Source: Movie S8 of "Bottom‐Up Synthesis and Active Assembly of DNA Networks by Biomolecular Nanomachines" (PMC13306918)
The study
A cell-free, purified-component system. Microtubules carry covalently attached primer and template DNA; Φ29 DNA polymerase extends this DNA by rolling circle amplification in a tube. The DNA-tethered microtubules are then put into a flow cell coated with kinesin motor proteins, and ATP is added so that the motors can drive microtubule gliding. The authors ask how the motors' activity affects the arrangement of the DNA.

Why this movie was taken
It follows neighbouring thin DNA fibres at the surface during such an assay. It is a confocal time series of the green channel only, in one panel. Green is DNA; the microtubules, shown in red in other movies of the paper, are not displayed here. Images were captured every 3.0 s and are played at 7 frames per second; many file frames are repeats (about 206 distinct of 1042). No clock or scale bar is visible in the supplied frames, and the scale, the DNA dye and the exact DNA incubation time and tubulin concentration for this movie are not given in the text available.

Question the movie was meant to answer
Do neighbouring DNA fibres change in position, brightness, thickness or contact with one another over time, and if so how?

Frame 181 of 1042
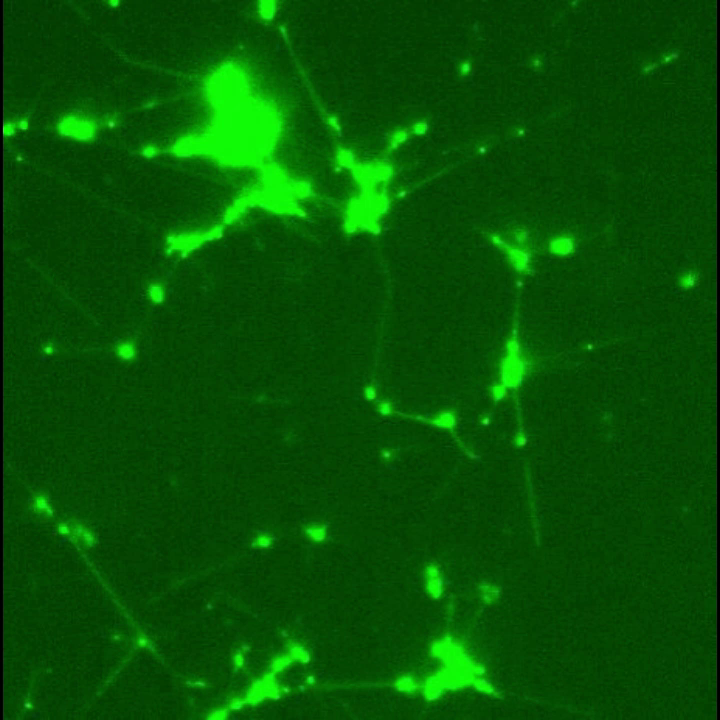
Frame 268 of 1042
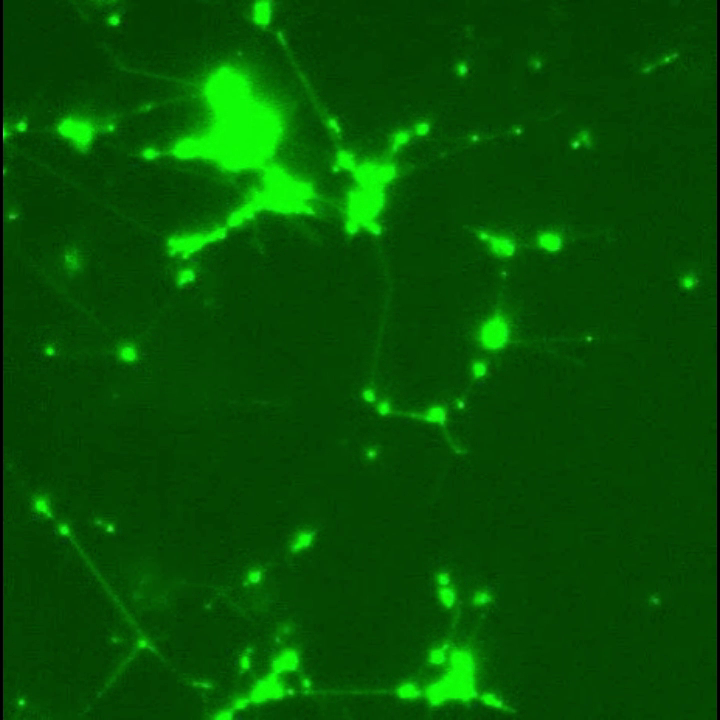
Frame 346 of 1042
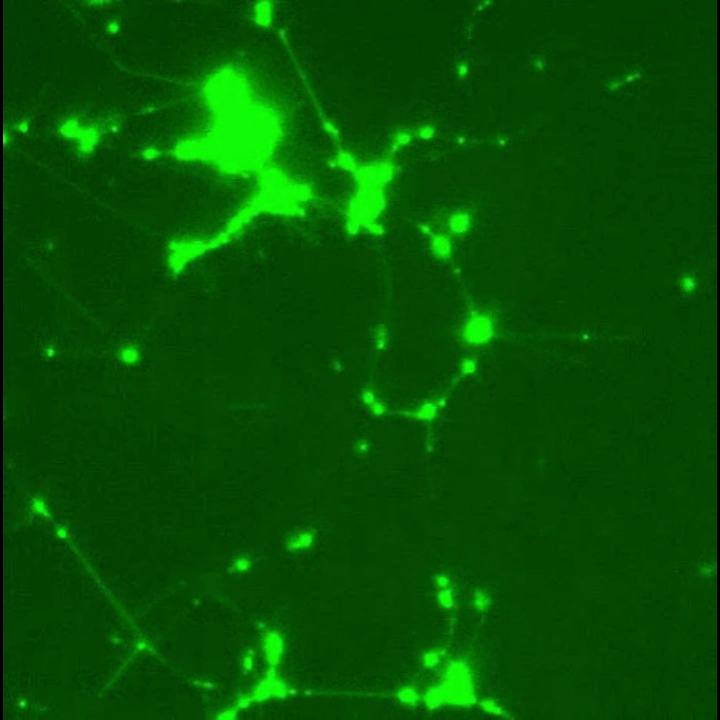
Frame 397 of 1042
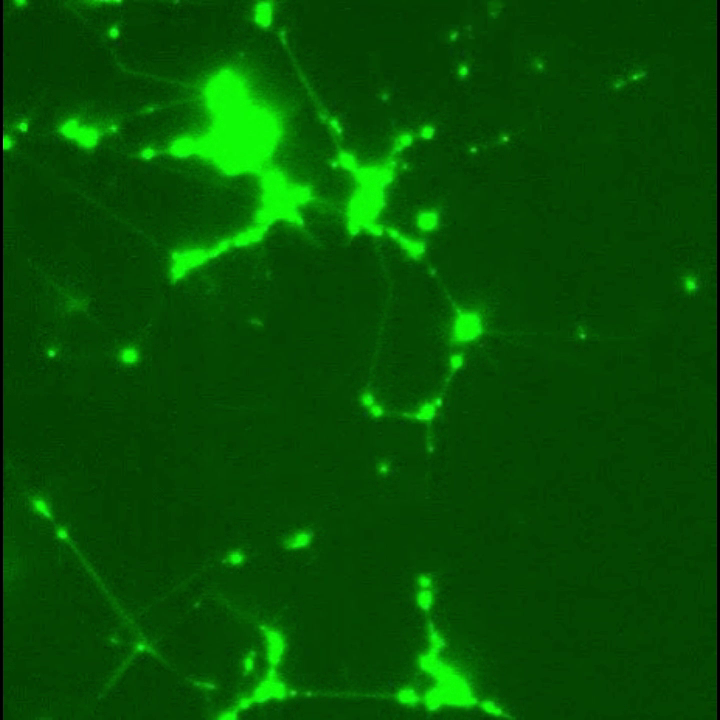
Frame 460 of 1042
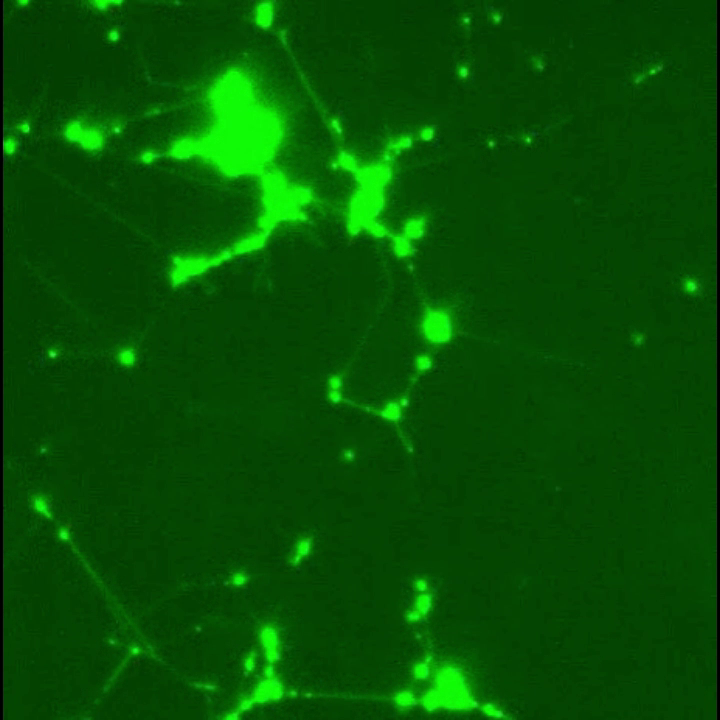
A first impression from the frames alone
A moving DNA doublet follows the bowed fibre along much of its length. Frames: a bead sits on the fibre's bend at 328, a two-part body lies on the fibre lower down at 346 and near the bead pair at 352, and it is gone at 377. A particle merely crossing would meet the fibre at one point; this one seems to follow its course. Inference: the fibre may lie along a microtubule route, may steer a microtubule gliding beside it, or may let a DNA loop slide along it. Fibre-guided transport would organise DNA differently from random collisions. One event could still be a chance alignment.

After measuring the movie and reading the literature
A leashed DNA particle turns beside a fibre
In one event, a DNA particle that seemed to follow a thin DNA fibre was trailing a DNA strand pulled from a clump, stalled and turned while that strand held a nearly fixed length, then ran straight beside the fibre; whether the strand or the fibre caused the turn is untested.

The first reader saw a DNA doublet move along a bowed fibre and suggested that the fibre guides it. The movement is real. The guidance is not supported, and the alternative offered here rests on one event whose cause is untested: microtubules are not displayed, and no search for tethered turns was made in other movies.

In the distinct 3 s images a DNA bead leaves the right-hand aggregate at frame 311. A faint line joins it to the aggregate, so it appears to draw out a tether. It starts at 19 px per image, then slows to 10.6 and 2.8 px at frame 327, where it reaches the fibre's bend. Other movers take a median 23 px, and 1% of their steps are below 8 px. Next it steps back to the right, then heads down. Its separation from a second bead at the aggregate edge stays at 45-49 px over these four images, about 3.1-3.4 um with the 50 um field. Then the second bead jumps 49 px and closes on the first. Both move on at 21-24 px per image, the normal gliding speed. The 'doublet' is these two beads.

A leash would do this: pay out, go taut, turn the bead, release, recoil. Against a simple swing, the anchor moved and 17 degrees of the turn came before the stall. The fibre is a weaker candidate. While re-aiming, the bead is 7-9 px (0.5-0.6 um) from it, on the tether side. After release its path is straight to within 2.6 px, and so is the fibre beside it, so parallel running over 5.8 um is not curve-following. One other mover crosses the same fibre near the same bend without obvious deflection. But the stall happens at the bend, and small apparent fibre offsets there cannot be separated from glow, so contact may contribute.

Among 39 tracks here, the aligned run is one random placement reaches 3% of the time, with the event chosen beforehand. None of three other movies showed an excess, with lower sensitivity and only two encounters in one. The bead pair's signal rises from 57k to 80k, then settles at 58.5k; where the doublet went is unknown.

The paper reports stalling at maximal DNA extension, resumption on breaking, and undeflected crossing by microtubules without visible DNA (Figure 5). It uses this movie for thickening only. Pinned microtubules are known to spiral or leave their course. What is left is one possible DNA-leash turn, to be tested in two-channel data.

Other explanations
1. Fibre steers the bead or microtubule, or a brief DNA-DNA contact at the bend causes or helps the turn (22%). For: contact at the turning point; parallel within about 1 degree; aligned run of 15 samples exceeds random placement (p = 0.03), total aligned 31 against null 95th percentile 21, though chosen after the fact and track 21, a bead of the collapsing chain, supplies part. Against: 7-9 px gap during the turn, no clear fibre deflection, 1 of 1 inspected crossing mover not deflected, no excess in 3 of 3 other movies.

2. A DNA loop slides along the fibre (4%). Against: the bead stays to one side through 353, speed equals free gliders, no lasting material at the pair.

3. Fibre lies on a microtubule route (6%). For: two beads use nearly the same course. Against: they appear joined; another mover crosses the fibre.

4. Chance free turn (7%). Of 116 free five-step windows 1.7%, all from 1 of 20 tracks, turn by 49 degrees or more, so it is rare but does occur.

5. Artefact (under 1%): drift, focus or repeats. The spot at (364,446) holds within about 1 px through the event.

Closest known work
PMC13306918 (source, opened) is nearest: same stall at full DNA extension and resumption after breaking; left as new: a turn of the tethered particle before release (1 event, cause untested).

PMC9719553 (opened passages): microtubules pinned at the tip fishtail or spiral on kinesin, and deviation from the trajectory is used as a sign of pinning. Same principle (a constraint redirects a glider); differs because the pin is a surface defect at the tip, not a 3 um DNA tether.

PMC12056559 (opened passages): simulated filaments pinned at one end rotate or beat. Same class; no DNA tether.

PMC5792447 and PMC11141615 (titles/abstract openings only): DNA-functionalised microtubules swarming or assembling; no fibre guidance in the openings. Source references 40-43 on DNA stretching were not available in the text read and could contain the same behaviour.

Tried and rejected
Fibre deflection as evidence of coupling: offsets of 2-3 px at 323-327 and 4.3 px at one row at 331, within 10-18 px of the bead and confounded by bead and tether glow; not accepted, not excluded. Lasting delivery to the bead pair: signal returned close to baseline. Fibre-following survey: S8 nominally above null; S6 4.8 um aligned (null median 7.8); S5 28.2 um (null median 23.1; 3 long runs against 1.9 expected); S7 0 um. The S5 merged frames around those runs were too crowded to resolve by eye. The survey recovers the known case in S8 (track 11), but detection thresholds were higher in S5-S7 (34-38 against 22), so the null there is weaker. Literature searches found nothing closer.

